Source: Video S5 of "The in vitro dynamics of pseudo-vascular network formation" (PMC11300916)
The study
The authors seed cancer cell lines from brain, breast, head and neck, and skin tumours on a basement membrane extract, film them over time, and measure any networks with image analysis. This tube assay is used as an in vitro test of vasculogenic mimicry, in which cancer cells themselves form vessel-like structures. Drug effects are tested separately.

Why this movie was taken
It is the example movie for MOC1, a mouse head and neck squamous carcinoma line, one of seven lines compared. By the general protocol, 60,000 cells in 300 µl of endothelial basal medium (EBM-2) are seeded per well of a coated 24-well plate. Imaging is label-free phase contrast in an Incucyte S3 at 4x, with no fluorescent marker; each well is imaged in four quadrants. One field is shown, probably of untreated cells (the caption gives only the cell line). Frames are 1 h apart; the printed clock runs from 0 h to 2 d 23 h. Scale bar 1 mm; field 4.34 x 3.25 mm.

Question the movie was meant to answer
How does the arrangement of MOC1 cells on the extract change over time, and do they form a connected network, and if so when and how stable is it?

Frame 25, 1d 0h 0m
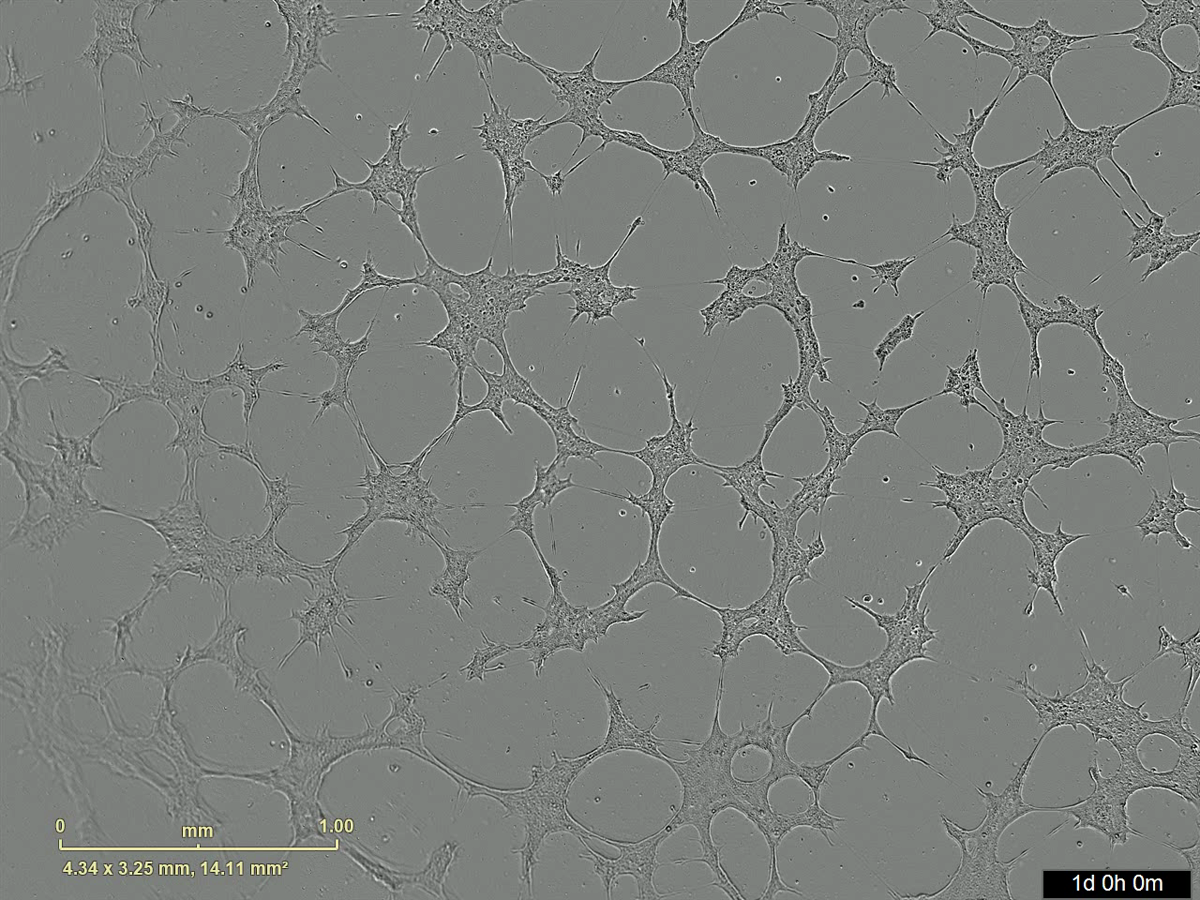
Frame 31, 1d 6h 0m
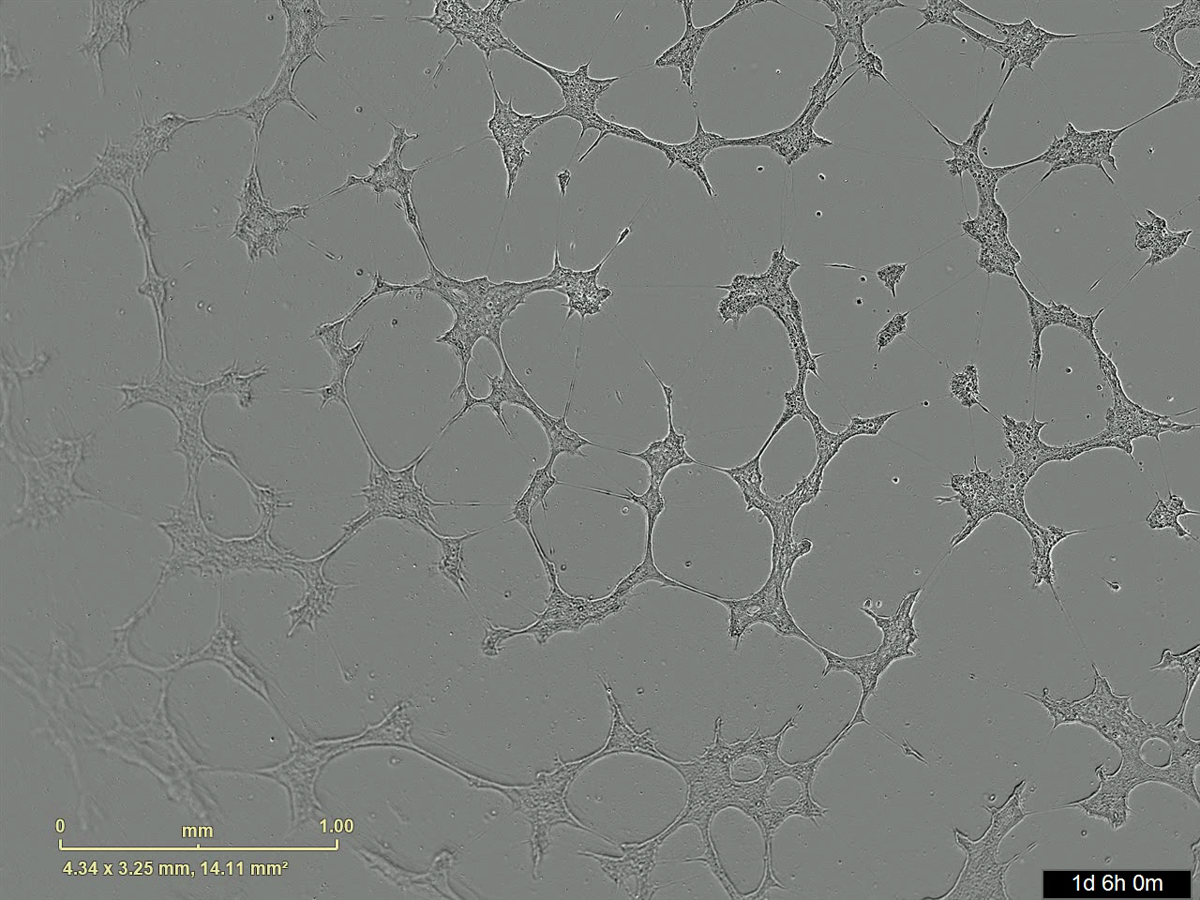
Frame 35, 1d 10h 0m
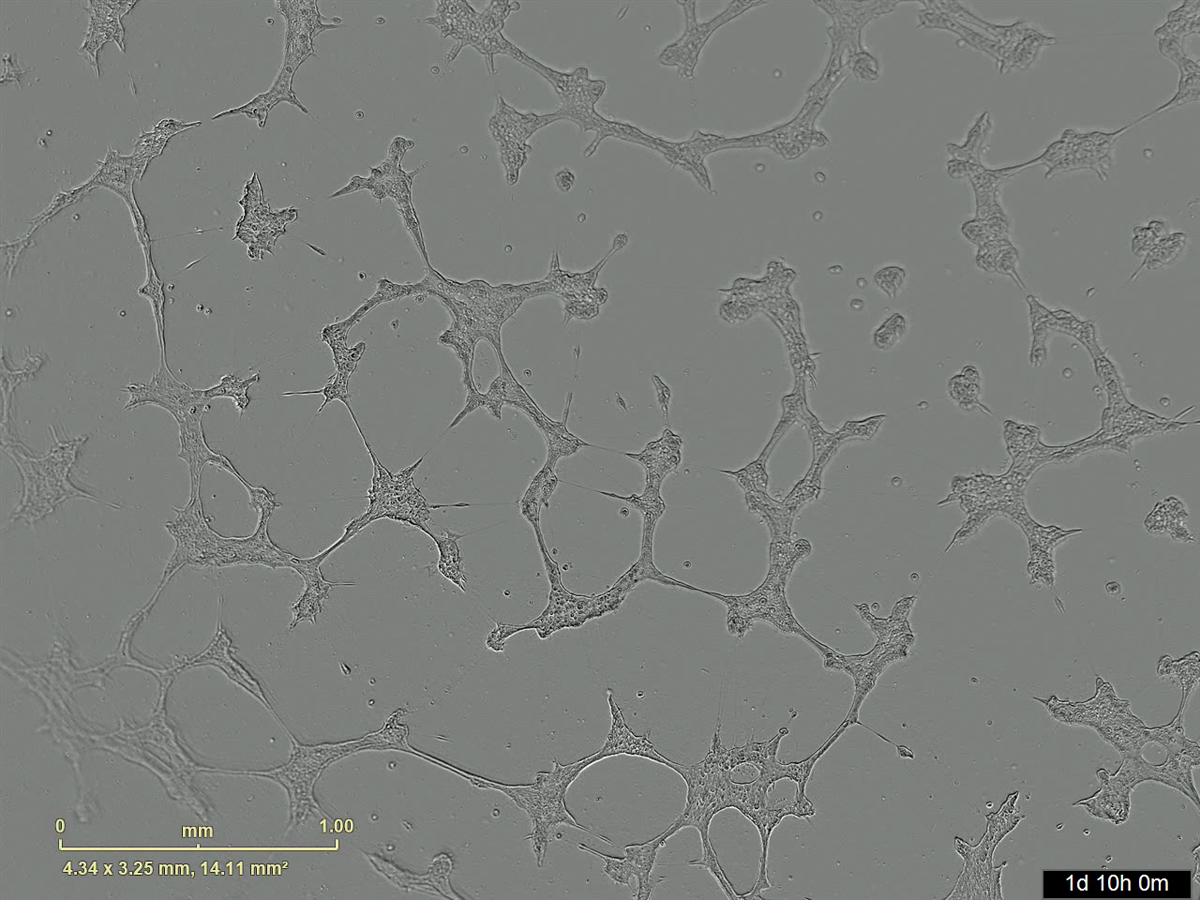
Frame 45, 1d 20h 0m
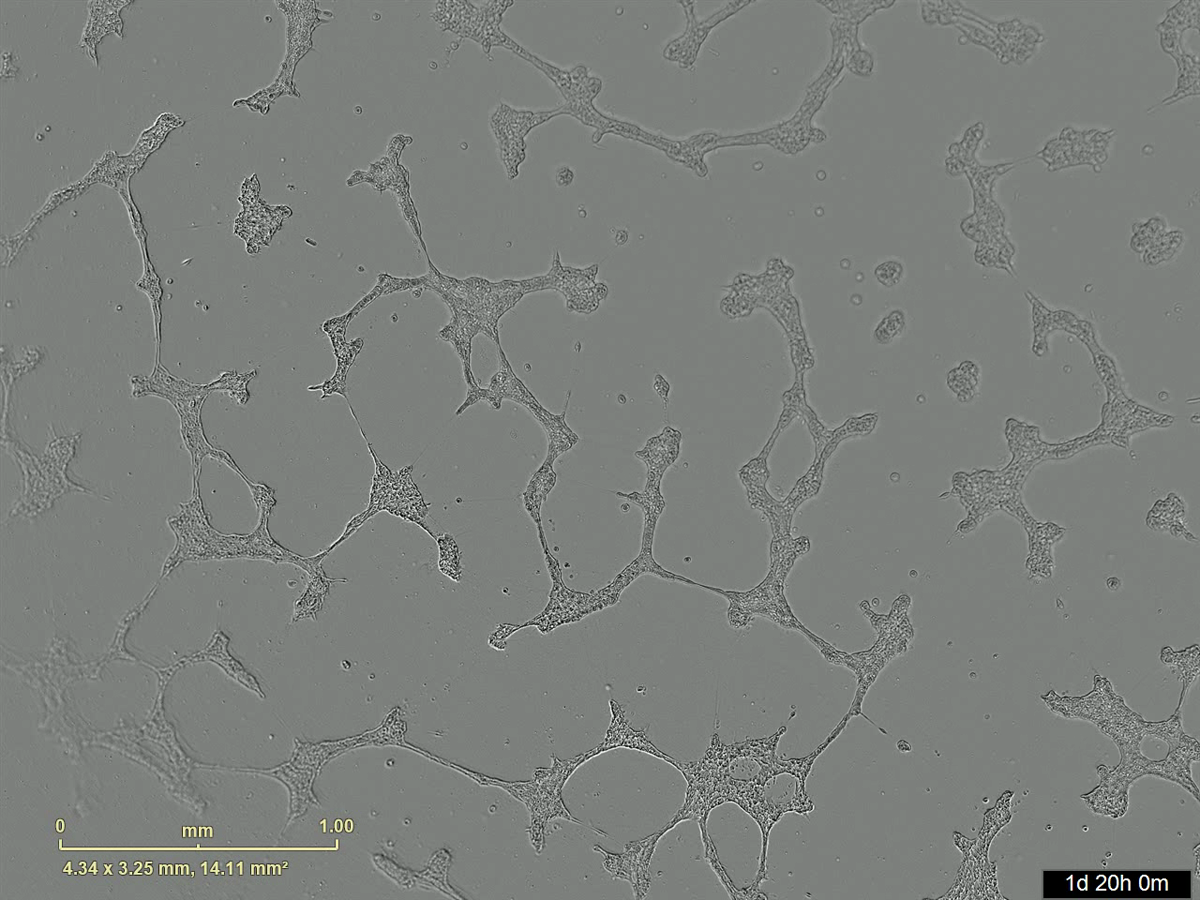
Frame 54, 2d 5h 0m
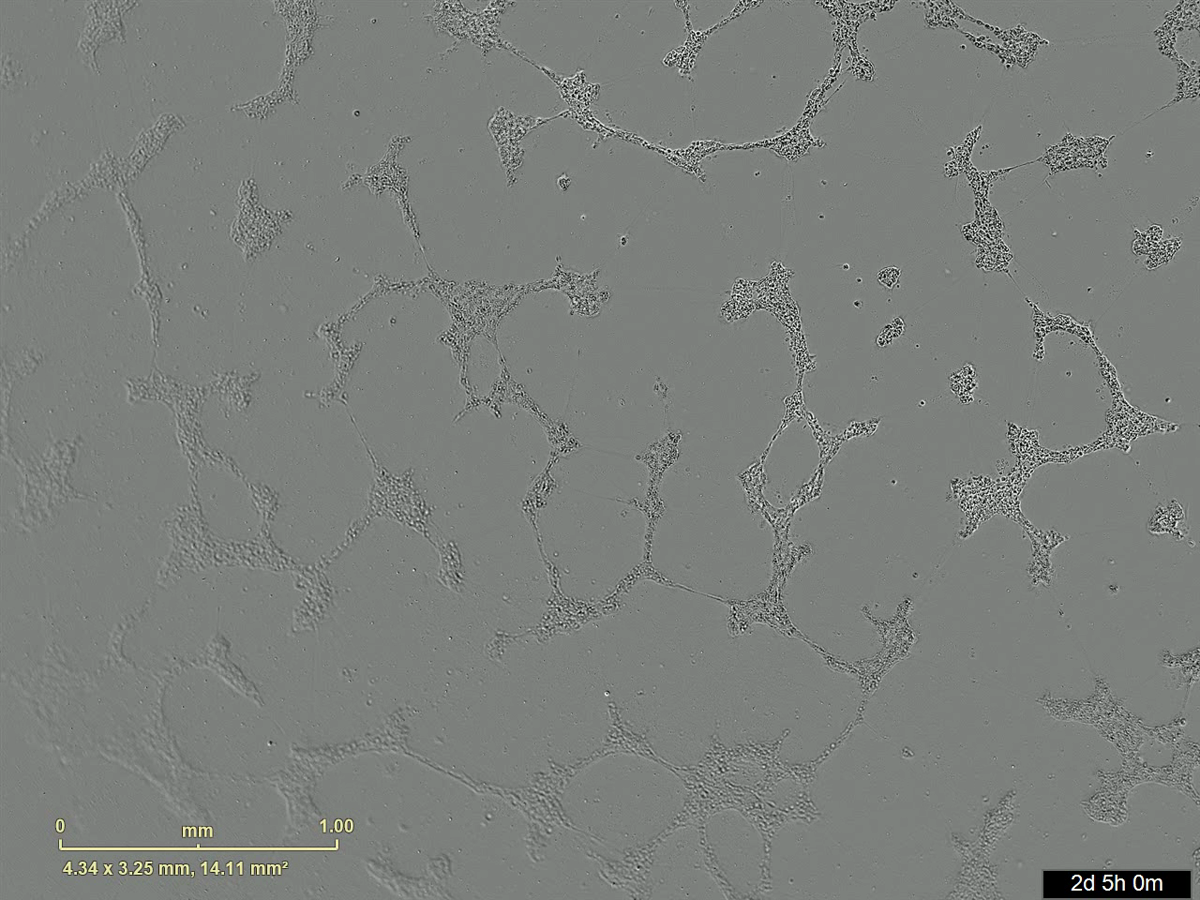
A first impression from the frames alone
Loop survival runs opposite to foam-like coarsening: broad loops open while some small rings persist. In the frames, the small oval ring in the upper central cord stays closed from about 1d 0h to the end, while the much larger central loops beside it lose a side between 1d 0h and about 1d 12h. In a coarsening foam, or in a cord network driven by line tension, small loops would be expected to shrink and vanish first. Here gaps disappear mainly because a slender border fails, and the oval ring neither fills nor collapses. Inference: survival is set by border width and length, or by local gel anchorage, and not by loop size as such. Some of the other small rings may fill in late, so the rule may not be general.

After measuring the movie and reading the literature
Smallest gaps close while larger gaps tear open
In one film of mouse mouth-cancer cells condensing into a net, small gaps shrink and only the tiniest fill in, while larger gaps are lost when a side breaks, and the small ring that seemed to defy shrinkage was two tiny rings that merged shortly before the net stopped moving.

Tests that would settle the claim, many wells and cut borders, cannot be run here; all counts below come from one field of one well, and steps from the same loop are not independent.

The claim is that loops survive in the opposite order to a coarsening foam: broad loops open while a small oval ring persists. The images are partly as described. The oval stays closed from frame 28 to the end, and the central loops beside it lose their upper sides, the right one at about 1d 10h-1d 11h. But at 1d 0h the oval did not exist: there were two tiny, previously shrinking rings, and the cell bridge between them parted by frame 28. Three other small rings shrank to a fraction of their area.

Across 243 loop-steps, 25 of 26 fillings were in loops below 6 thousand square micrometres. Kept loops below 15 thousand shrank in 36 of 43 steps; those above 40 thousand in 15 of 53. Three segmentation settings agree on this trend. So small loops do tend to shrink, as in coarsening.

Parts of the reader's inference survive. Breaks outnumber fillings, 91 to 26, and narrow borders go with breaking. Breaking does not rise steadily with size: it is commonest at 15-40 thousand. Rings of 6-15 thousand were kept in 20 of 21 steps in frames 24-38, against 22 of 37 for the broadest class. Thus 'some small rings outlast broad loops' holds here; 'opposite to foam' and 'not size' do not.

Cord motion fell about threefold by frame 31 and was near zero after frame 46; 41 of 41 steps of small and mid-sized loops in frames 38-54 ended closed. I infer that the oval gained area by merging just before arrest. Against that, it held steady from frame 28 while similar rings shrank until about frame 36, so local anchorage may help; it is untested, as are contraction and cell death.

In MOC2 a broad loop breaks and its smaller neighbour then shrinks nearly shut. MDA-MB-231 and early MOC2 share the size trend; late MOC2 reverses it, though that segmentation is poor, and 4T1-T has too few kept loops.

The source paper analyses MOC1 at 8-12 h only and reports transience and aggregation. Breaking of narrow clusters is published for carcinoma cells on Matrigel (PMC6834294), and shrinking small lacunae in a model (PMC2528254). What remains is ordinary coarsening with arrest.

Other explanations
1. First reader: survival set by border width, not size. Supported: breaks outnumber fillings, and narrow borders break. Not supported: size has no role, or the order is opposite to foam; the smallest class is the one that fills and small loops shrink. As a complete account about 15%. Needs many wells and laser cuts; cannot be run here.
2. Local gel anchorage holds the oval. For: constant area from frame 28 while similar rings shrank until about frame 36. Against: all stops soon after. Untestable (no gel marker). About 25% as a contributor.
3. Geometry: broad loops have more and longer borders, so more chances to break. Hazard per border was not measured. About 40% as a contributor.
4. Focus or segmentation artefact. Against for the shrinkage trend: three settings agree, and regression to the mean would give the opposite sign. It does inflate break counts where thin borders fall below threshold. About 5% for the trend.

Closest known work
PMC6834294 (opened by passages): endothelial, fibroblast and carcinoma cells on Matrigel. 'Long and narrow clusters eventually break and retract, letting the adjacent holes merge'; mean hole size rises tenfold in a day. Same: narrow-border failure and coarsening. Different: the passages read do not score shrinkage of small holes.
PMC2528254 (opened by passages): simulated endothelial networks, 'smaller lacunae shrink and disappear'. Same: size-dependent loss. Different: a model, where large lacunae subdivide by sprouting.
PMC2562951: could not be opened.
PMC11300916: source, opened.
Left as new: only the measured size sorting in one MOC1 field and the origin of one ring by merging. Five searches.

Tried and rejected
Granularity as a timer of cell death: no step, so death is not claimed. Complete filling of the lower-cluster left ring: uncertain, as a dim outline remains. MOC2 statistics after frame 24: contradict the trend but are dominated by texture in wide cords scored as tiny loops. First motion script failed, rerun as a check. Late loops (7 at frame 31) are too few to separate width from size. My first draft said breaking rises with size; the per-step counts in a check do not show that, and the claim is withdrawn.

